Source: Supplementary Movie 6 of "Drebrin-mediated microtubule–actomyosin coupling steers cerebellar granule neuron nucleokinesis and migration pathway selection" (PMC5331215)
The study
The authors film cerebellar granule neurons, purified from 7-day-old mice and cultured in conditions that recapitulate their radial migration along glia, to study how the actin and microtubule cytoskeletons work together as these neurons move. They use drebrin, a protein that binds actin filaments and the microtubule plus-end protein EB3, as an entry point.

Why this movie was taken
It is one of a set pairing drebrin with other markers in living, otherwise unperturbed neurons. Green is JAM-C-pHluorin, an adhesion molecule needed for granule neuron migration, carrying a pH-sensitive tag used to show protein at the cell surface. Red is drebrin E-2xKO1. Single panel, lattice light-sheet microscopy, deconvolved; each frame is a maximum projection through the whole depth of the cell (0.2 µm steps). Stacks were taken every 17 s; no clock is printed. Scale bar 2 µm. Other red objects in the field are not identified, and no label marks the direction of migration.

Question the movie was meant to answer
Where are surface JAM-C and drebrin in the neuron, and how do their positions relate to each other and to the cell body over time?

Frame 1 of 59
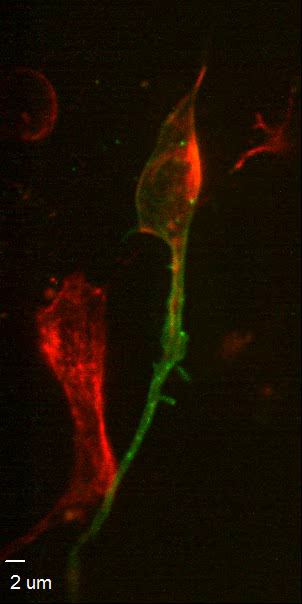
A cerebellar granule neuron migrates by extending a leading process along its substrate, then pulling its nucleus-filled soma after it. In earlier work on these neurons, actomyosin flow and the centrosome advance into the proximal leading process before the soma moves. JAM-C provides adhesion, and its pHluorin tag is quenched in acidic vesicles, so signal mainly reports protein exposed at the surface. Drebrin binds actin filaments and EB3 on growing microtubule ends, so it could couple the two cytoskeletons where force or steering is needed. The movie asks whether drebrin and surface JAM-C share a domain, and whether either shifts as the soma moves.

Here the neuron is already polarized, with a spindle-shaped soma, a short tapering process at one pole and a long process at the other. The long one is probably the leading process, though a single frame cannot show direction. The two proteins are largely segregated. Drebrin is densest along one flank of the soma, beside the dim oval that is probably the nucleus, and continues into the short process and the core of the proximal long process. JAM-C outlines that process, extending farther along it and into a swelling and fine, filopodium-like side branches, but is weak around the soma. The broad drebrin-rich cell alongside shows little JAM-C; its identity is unknown.

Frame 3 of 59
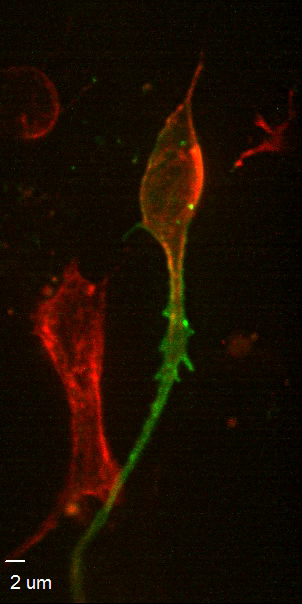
The proximal long process is actively remodelling its membrane while the soma stays nearly in place. Over about 34 s, the swelling spreads a thin, veil-like sheet to one side, which then gives way to short spikes. The two fine side branches seen earlier shorten or vanish, while a new one extends on the opposite side and shrinks to a stub within one interval. Such turnover probably reflects local actin assembly and retraction. JAM-C fills these protrusions but drebrin is scarce in them, remaining in the process core, so the two proteins stay segregated even where actin is probably most dynamic.

At the soma's base, the abrupt shoulder smooths into a funnel, its sides lined by drebrin. This could mean cytoplasm is being drawn into the process ahead of the nucleus, which would fit a leading process, but clear soma advance is not yet visible. Drebrin remains concentrated on the same flank, where a JAM-C spot has brightened, possibly through exposure at the surface.

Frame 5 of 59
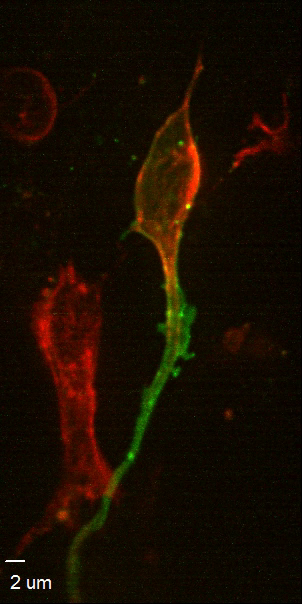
The proximal process keeps its protrusive machinery in one zone but redeploys it. Over about 34 s, the spikes and ruffles on both sides of the process reorganize: a small lobe appears nearer the soma and spreads into a broad veil along one flank, while the more distal sheet and spikes largely withdraw, leaving a smoother shaft. This probably reflects local switching between branched-actin assembly and retraction as the neuron probes for contact. JAM-C lines the new veil, so adhesion protein is available wherever the membrane explores, whereas drebrin stays in the shaft as two thin longitudinal strands. In the neck each strand runs close under a JAM-C-lined edge, so the proteins are neighbours there and separate mainly in the veils. In other work, drebrin in these neurons forms paired actin-containing collars just beneath the leading-process membrane [PMC5646344], and these strands are probably the same structures.

The soma makes no clear advance; the small sideways shift is shared by neighbouring cells. Its base still has a corner where a shortening JAM-C-positive branch attaches, so the earlier smoothing into a funnel is incomplete. Drebrin is now more distinct at that corner but remains densest on the opposite flank, with the JAM-C spot persisting near that band's lower end.

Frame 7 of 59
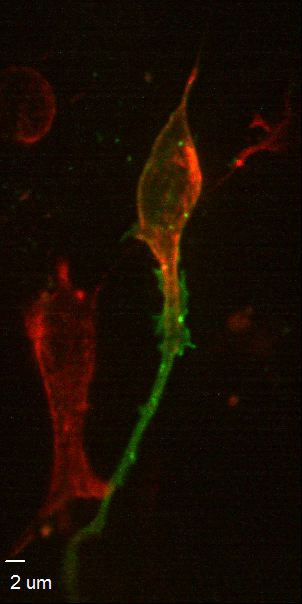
The neuron is extending its protrusive zone toward the soma and onto both flanks of the process. The one-sided veil first spreads up the shaft as a narrower ribbon, then breaks into spikes and ruffles on both sides that nearly reach the soma's base. This probably reflects actin assembly restarting at new membrane sites. JAM-C fills these protrusions, and a bright JAM-C spot appears in the veil within one interval and persists, perhaps from local exposure at the surface or clustering. Drebrin stays mostly as paired strands in the neck and core, with at most small flecks reaching the veil.

The soma may be starting to edge toward the long process: its base and corner shift that way by roughly half a micrometre, while a drebrin-rich thickening on the short process moves closer to the soma. Both would fit the long process leading, but the shift is too small to settle direction. Drebrin keeps its flank bias, now with a clearer strand reaching inward, as the JAM-C spot beside it dims.

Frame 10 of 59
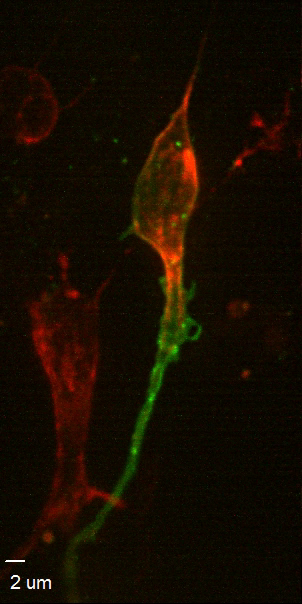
The neuron is concentrating drebrin where the soma meets the long process. Drebrin brightens along the funnel and neck over the first two intervals. By the end it forms a patchy band across the neck, with clumps reaching into the soma's base, while the flank band stays strong. This probably reflects actin gathering ahead of the nucleus, as expected if the long process leads, though drebrin alone cannot show contraction.

The soma keeps inching toward the long process. The basal corner slips slightly back, but the rear edge and the soma as a whole hold their earlier half-micrometre gain and add a few tenths more, while debris beside the cell does not follow. In the short process, the drebrin-rich thickening keeps sliding toward the soma and spreads out, consistent with transport or rear contraction.

JAM-C-lined veils briefly broaden on both flanks, then collapse on one. On the other, the veil reshapes into a lobe edged by a ring, perhaps a curled ruffle. Its JAM-C spot persists while drebrin strands stay in the shaft, so protrusions remain drebrin-poor.

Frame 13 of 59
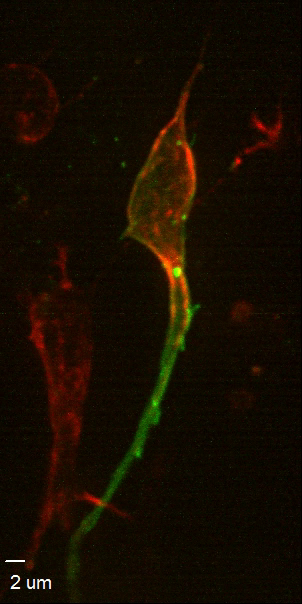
The neuron is pulling in its veils and gathering surface JAM-C at the drebrin-rich neck. The ringed lobe fills in and then collapses, and a narrower veil beside the neck disappears, leaving a gently bowed shaft with a few small spikes. As that veil withdraws, a bright JAM-C patch appears at its base and, one interval later, is a compact round spot at the soma–process junction. Folding of collapsed membrane could concentrate the protein this way; clustering or delivery to the surface is also possible. This is the clearest local overlap with drebrin so far, although a projection cannot prove contact.

Drebrin also redistributes: its flank clump thins into a longer cortical band and the patches in the soma's base fade, while the paired strands are clearer along the shaft. The base and rear taper edge on by a few tenths of a micrometre, bringing the soma's total drift toward the long process to about 1.5 µm. JAM-C spots on the soma stay nearly in place. That does not rule out translocation: in other recordings, granule neuron somata slide past JAM-C adhesions that stay behind [PMC4289176].

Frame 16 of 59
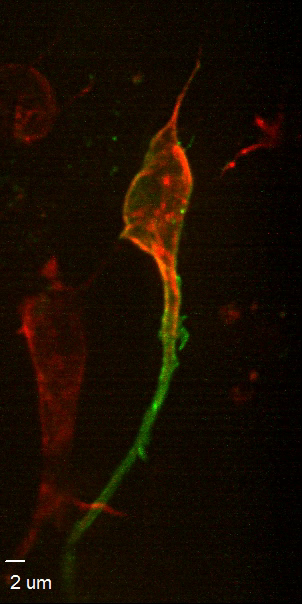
The neuron disperses or internalizes the JAM-C it had gathered at the neck, while drebrin builds up there again. The round JAM-C spot is gone within one 17 s interval. That speed fits uptake into a vesicle that acidifies and quenches pHluorin, or unfolding of crumpled membrane, so that bright overlap with drebrin was brief.

Drebrin then thickens in the funnel: a strand reaches from the neck into the soma's base, and becomes a broad band with discrete clumps scattered through the cytoplasm. The clumps lie beside and below the dim oval, probably the nucleus, which now bulges against the opposite flank as the rear shoulder indents. Actin is probably reorganizing around the nucleus, possibly under contraction. The rear draws forward by roughly 0.8 µm and the soma as a whole by about 0.4 µm toward the long process; only its sideways shift is shared with neighbours.

Protrusion also resumes along the shaft, where a JAM-C-rich spike appears near the neck and shortens, and farther along a ruffle curls outward, with little drebrin in either.

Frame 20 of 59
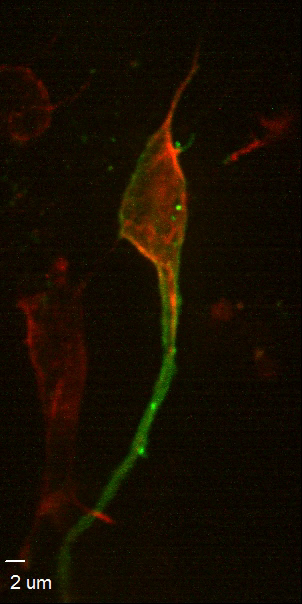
The neuron is relaxing its rear shoulder and withdrawing protrusions while its soma keeps creeping toward the long process. The indented contour fills out within about two intervals, leaving a smoother, angular soma, so the earlier nuclear bulge was a transient change of shape. JAM-C appears as small ruffles where the indentation fills and then lines that flank as drebrin weakens there, probably as cortical actin thins or loosens. The funnel end and the soma as a whole move on by about half a micrometre or slightly more, for a total of about 2.4 µm since the start, strengthening the case that the long process leads.

Drebrin's internal clumps give way to a diffuse haze and short strands, and the funnel band thins. Some dimming is shared by the neighbouring cell, but the pattern also changes: the opposite flank's band retreats toward the short process, ending at the base of a JAM-C-positive branch. That base has kept its place as the soma moved past it. In the long process, one drebrin strand now dominates.

The shaft's ruffles collapse. A more distal spike lengthens within one interval, then retracts to a bright JAM-C spot, supporting the idea that folding membrane can concentrate signal. Another JAM-C spot at the drebrin-rich neck lasts only one frame, again suggesting brief overlap.

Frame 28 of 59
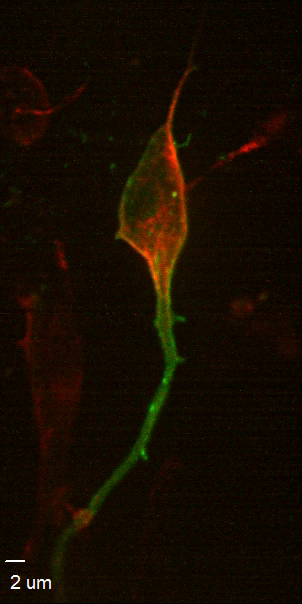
The neuron is consolidating drebrin ahead of what is probably its nucleus. Over about 2.3 minutes, the haze and short strands across the soma clear from the rear, exposing a dim oval, while drebrin patches fill the cytoplasm between that oval and the neck. An arch of drebrin briefly spans the neck, then the funnel lengthens into a smoother taper. This probably reflects actin gathering in front of the nucleus. The basal corner and rear taper now barely move, so after creeping about 2.5 µm toward the long process the soma has paused.

Drebrin's shaft strand fades back toward the funnel, so this domain is becoming more soma-proximal, while its flank band extends again along the soma. JAM-C still dominates the shaft, putting out short-lived spikes near the neck with little drebrin. The soma's main JAM-C spot shifts rearward by about 1 µm, opposite to drebrin's gathering.

A neighbour's fine drebrin-positive process reaches that flank; contact is possible but unproven in projection.

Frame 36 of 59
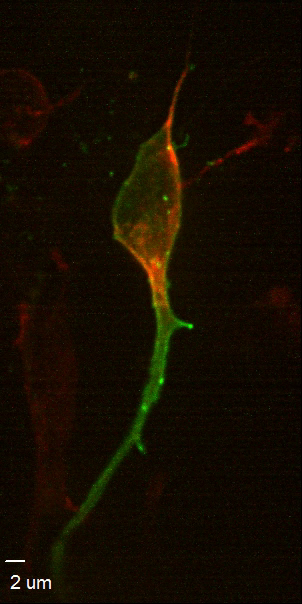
The neuron is keeping drebrin packed in the neck of the long process while its soma pauses, strengthening the case for an actin-rich domain ahead of what is probably its nucleus. Over about 2.3 minutes, patches in the soma thin out and the mid-flank band weakens, while the funnel's paired edge strands fill in to form a dense band reaching slightly into the shaft. The neck holds its brightness while drebrin in the soma drops by roughly a quarter, so the neck's share rises. Bleaching could explain part of the soma's loss, but a neck that does not dim with it suggests local retention or recruitment. The soma does not advance in this interval.

Just beyond this domain, a JAM-C-filled spike slides about 3.5 µm toward the soma while JAM-C spots in the shaft stay nearly put. This probably reflects rearward actin flow beneath the membrane, although replacement by a new spike is possible. Midway, a veil opens beside it and resolves into two spikes, leaving one with a broad base and bright tip. The shaft's kink also straightens, perhaps under tension. Drebrin remains scarce in these protrusions, so they stay segregated from it.

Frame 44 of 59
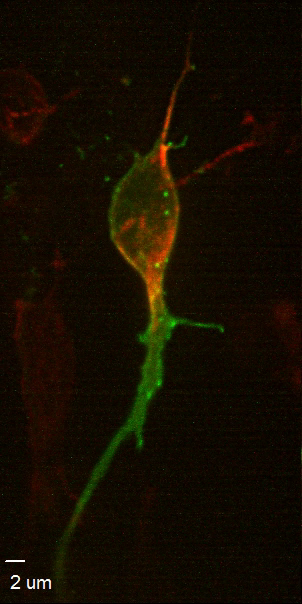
The neuron resumes its advance, drawing in the rear and rounding its soma while pushing out new membrane just beyond the drebrin-rich neck. The rear shoulder pulls forward by about 1.5 µm, the funnel end follows by nearly 1 µm, and the soma as a whole moves about 1 µm toward the long process. A JAM-C-positive side branch stays put and now sits at the level of the rear shoulder. The soma's JAM-C spots also barely move, as if held to the substrate or at the surface while the cell slides by. Whether the nucleus moves with the outline cannot be read without a label. Drebrin fits rear contraction with forward pulling: its flank band splits into a compact patch at the short process's base and a stronger band leading into the funnel, while short rods and clumps, probably reorganizing actin, appear in the soma.

Ahead of the neck, the JAM-C-filled spike roughly doubles to about 6 µm, then shortens slightly. Its base no longer slides toward the soma, perhaps because it is anchored. Veils open on the opposite flank, then on both, with little drebrin.

One JAM-C spot persists in the drebrin-rich funnel for over two minutes, so overlap there is not always brief as I suggested, though projection cannot prove contact.

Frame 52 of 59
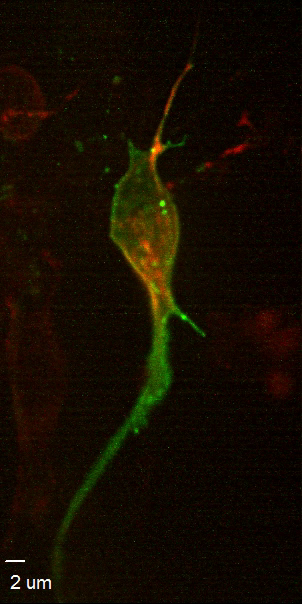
The neuron continues its second step toward the long process. The funnel broadens as soma contents extend about 2 µm into the former neck, while the rear narrows and both flanks behind the widest point pull in; front and rear of the soma each move forward by about 1 µm with little change in its projected area. The basal corner stays put and the main JAM-C spot edges forward by only about 1 µm, so parts of the surface lag. The rear leaves or re-extends a JAM-C-positive horn, perhaps a retraction fibre held at the substrate, while the body in front of it keeps advancing.

Drebrin dims by roughly a quarter in the neck, flank and soma alike, spreading through the wider funnel rather than packing the neck, and stands out as a central column of clumps in the soma's base, probably actin reorganizing ahead of the nucleus. A compact patch remains at the short process's base, now with a JAM-C spot; the neck's JAM-C spot fades.

The spike shortens, tilts away from the soma, and its base resumes sliding toward it by about 1 µm, arguing against firm anchoring. The shaft's veils collapse, then reopen farther out, again JAM-C-rich and drebrin-poor.

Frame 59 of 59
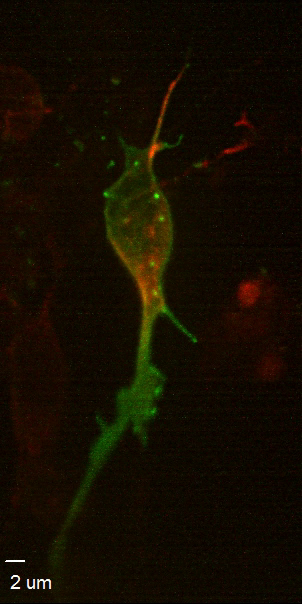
The neuron is moving its protrusive zone farther out along the long process while its soma pauses again. Over about 2 minutes, JAM-C-rich veils next to the neck collapse into a smooth, narrow shaft, while a broad lobe and then spikes open on both flanks farther out, probably as actin assembly restarts there. Drebrin remains scarce in these protrusions.

The soma fills out again behind the funnel and ends where it began this interval, after a brief overshoot. Drebrin's central clumps thin to sparse rods and its densest soma-side signal is in the funnel, mainly along one edge, so the drebrin pool ahead of the nucleus keeps changing form but persists. JAM-C spots lie within this region, and one that I said was fading has brightened, so local overlap recurs. Another leaves the short process's drebrin patch and moves about 1.5 µm into the rear horn, perhaps on a vesicle or membrane cluster.

Across roughly 16 minutes, the soma has advanced about 4 µm in two steps toward the long process, which is therefore probably leading. Drebrin has moved from the soma flank to the soma–process junction, while JAM-C has stayed on the exploring shaft membrane and at spots the soma slid past. Nuclear movement itself is not reported here.

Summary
The soma advances about 4 µm toward the long process in two steps: about 2.5 µm in the first 6 min and about 2 µm from roughly 11 to 14.5 min, with pauses between and after. Debris beside it and a JAM-C-positive side branch do not follow, so the long process is probably leading. Drebrin begins mainly in the soma and along one flank, then shifts to the soma–process junction, where it probably marks actin positioned to deform or pull the soma. Surface JAM-C lines the long process and its protrusions. From 0 to 1.7 min, veils and spikes spread along the shaft toward the soma. By 4.3 min they had largely withdrawn, a JAM-C spot at the neck had come and gone, and drebrin clumps filled the soma's base. At 9.9 min, late in the pause, drebrin was packed in the neck. During the second step it spread through a widening funnel with central clumps (14.5 min), and by 16.4 min JAM-C-rich lobes had opened farther out.

The outline moves at both ends with little change in area, but the basal flank and JAM-C spots lag and the nucleus is unlabelled, so nuclear translocation remains unproven.

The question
The movie answers this in large part. JAM-C dominates the long process and its drebrin-poor protrusions, with a weaker outline around the soma; drebrin dominates the soma cortex, funnel and short process. Frames 1, 7 and 36 show this best. In another neuron of this study, a general membrane tag is brighter on the soma than on the leading process, the reverse of JAM-C here, so JAM-C's bias probably reflects more than the amount of membrane. The two are neighbours in the neck, where paired drebrin strands run close under the JAM-C-lined edges; drebrin is known to form two such collars beneath the leading-process membrane [PMC5646344]. JAM-C spots also overlap drebrin there, briefly (frames 12–13) or for minutes (36–44), and again by frame 59. Drebrin's share in the proximal neck rises from under a tenth to about a quarter of the neuron's signal, while the soma's share falls by more than half, partly because the soma itself moves forward. Projection cannot establish contact, and drebrin dims unevenly across cells, so bleaching and focus are not excluded.

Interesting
First, the JAM-C-positive spot and branch beside the rear keep their lengthwise position to within a few tenths of a micrometre while the soma slides past (frames 1–44). In other recordings, granule neuron somata move past JAM-C adhesions that end up in the trailing process [PMC4289176], so this may be a substrate anchor. Moderate to high confidence that it is left behind; adhesion itself is not measured. The long-process spike is a weaker candidate, because its base slides. Test with traction microscopy or laser cutting.

Second, drebrin rises in the neck during the first step, dips near frame 20, and is packed there again just before the second. This could be cycles of actomyosin assembly ahead of the nucleus; drebrin has been described as cycling from soma to proximal leading process during migration [PMC5646344]. Confident about the net shift and one dip, unsure about contraction and the link to the steps, since only two were seen. Test with nuclear, F-actin and myosin II markers, a volume control for drebrin, and blebbistatin.

Third, JAM-C flecks mark the tip of a neighbour's drebrin-positive process near the soma, faint at first and clear from about frame 8. This could be adhesion, membrane transfer or the neighbour's own JAM-C. Low confidence, because overlap in projection could be coincidental. Test in single z-planes with differently tagged JAM-C in mixed cultures.

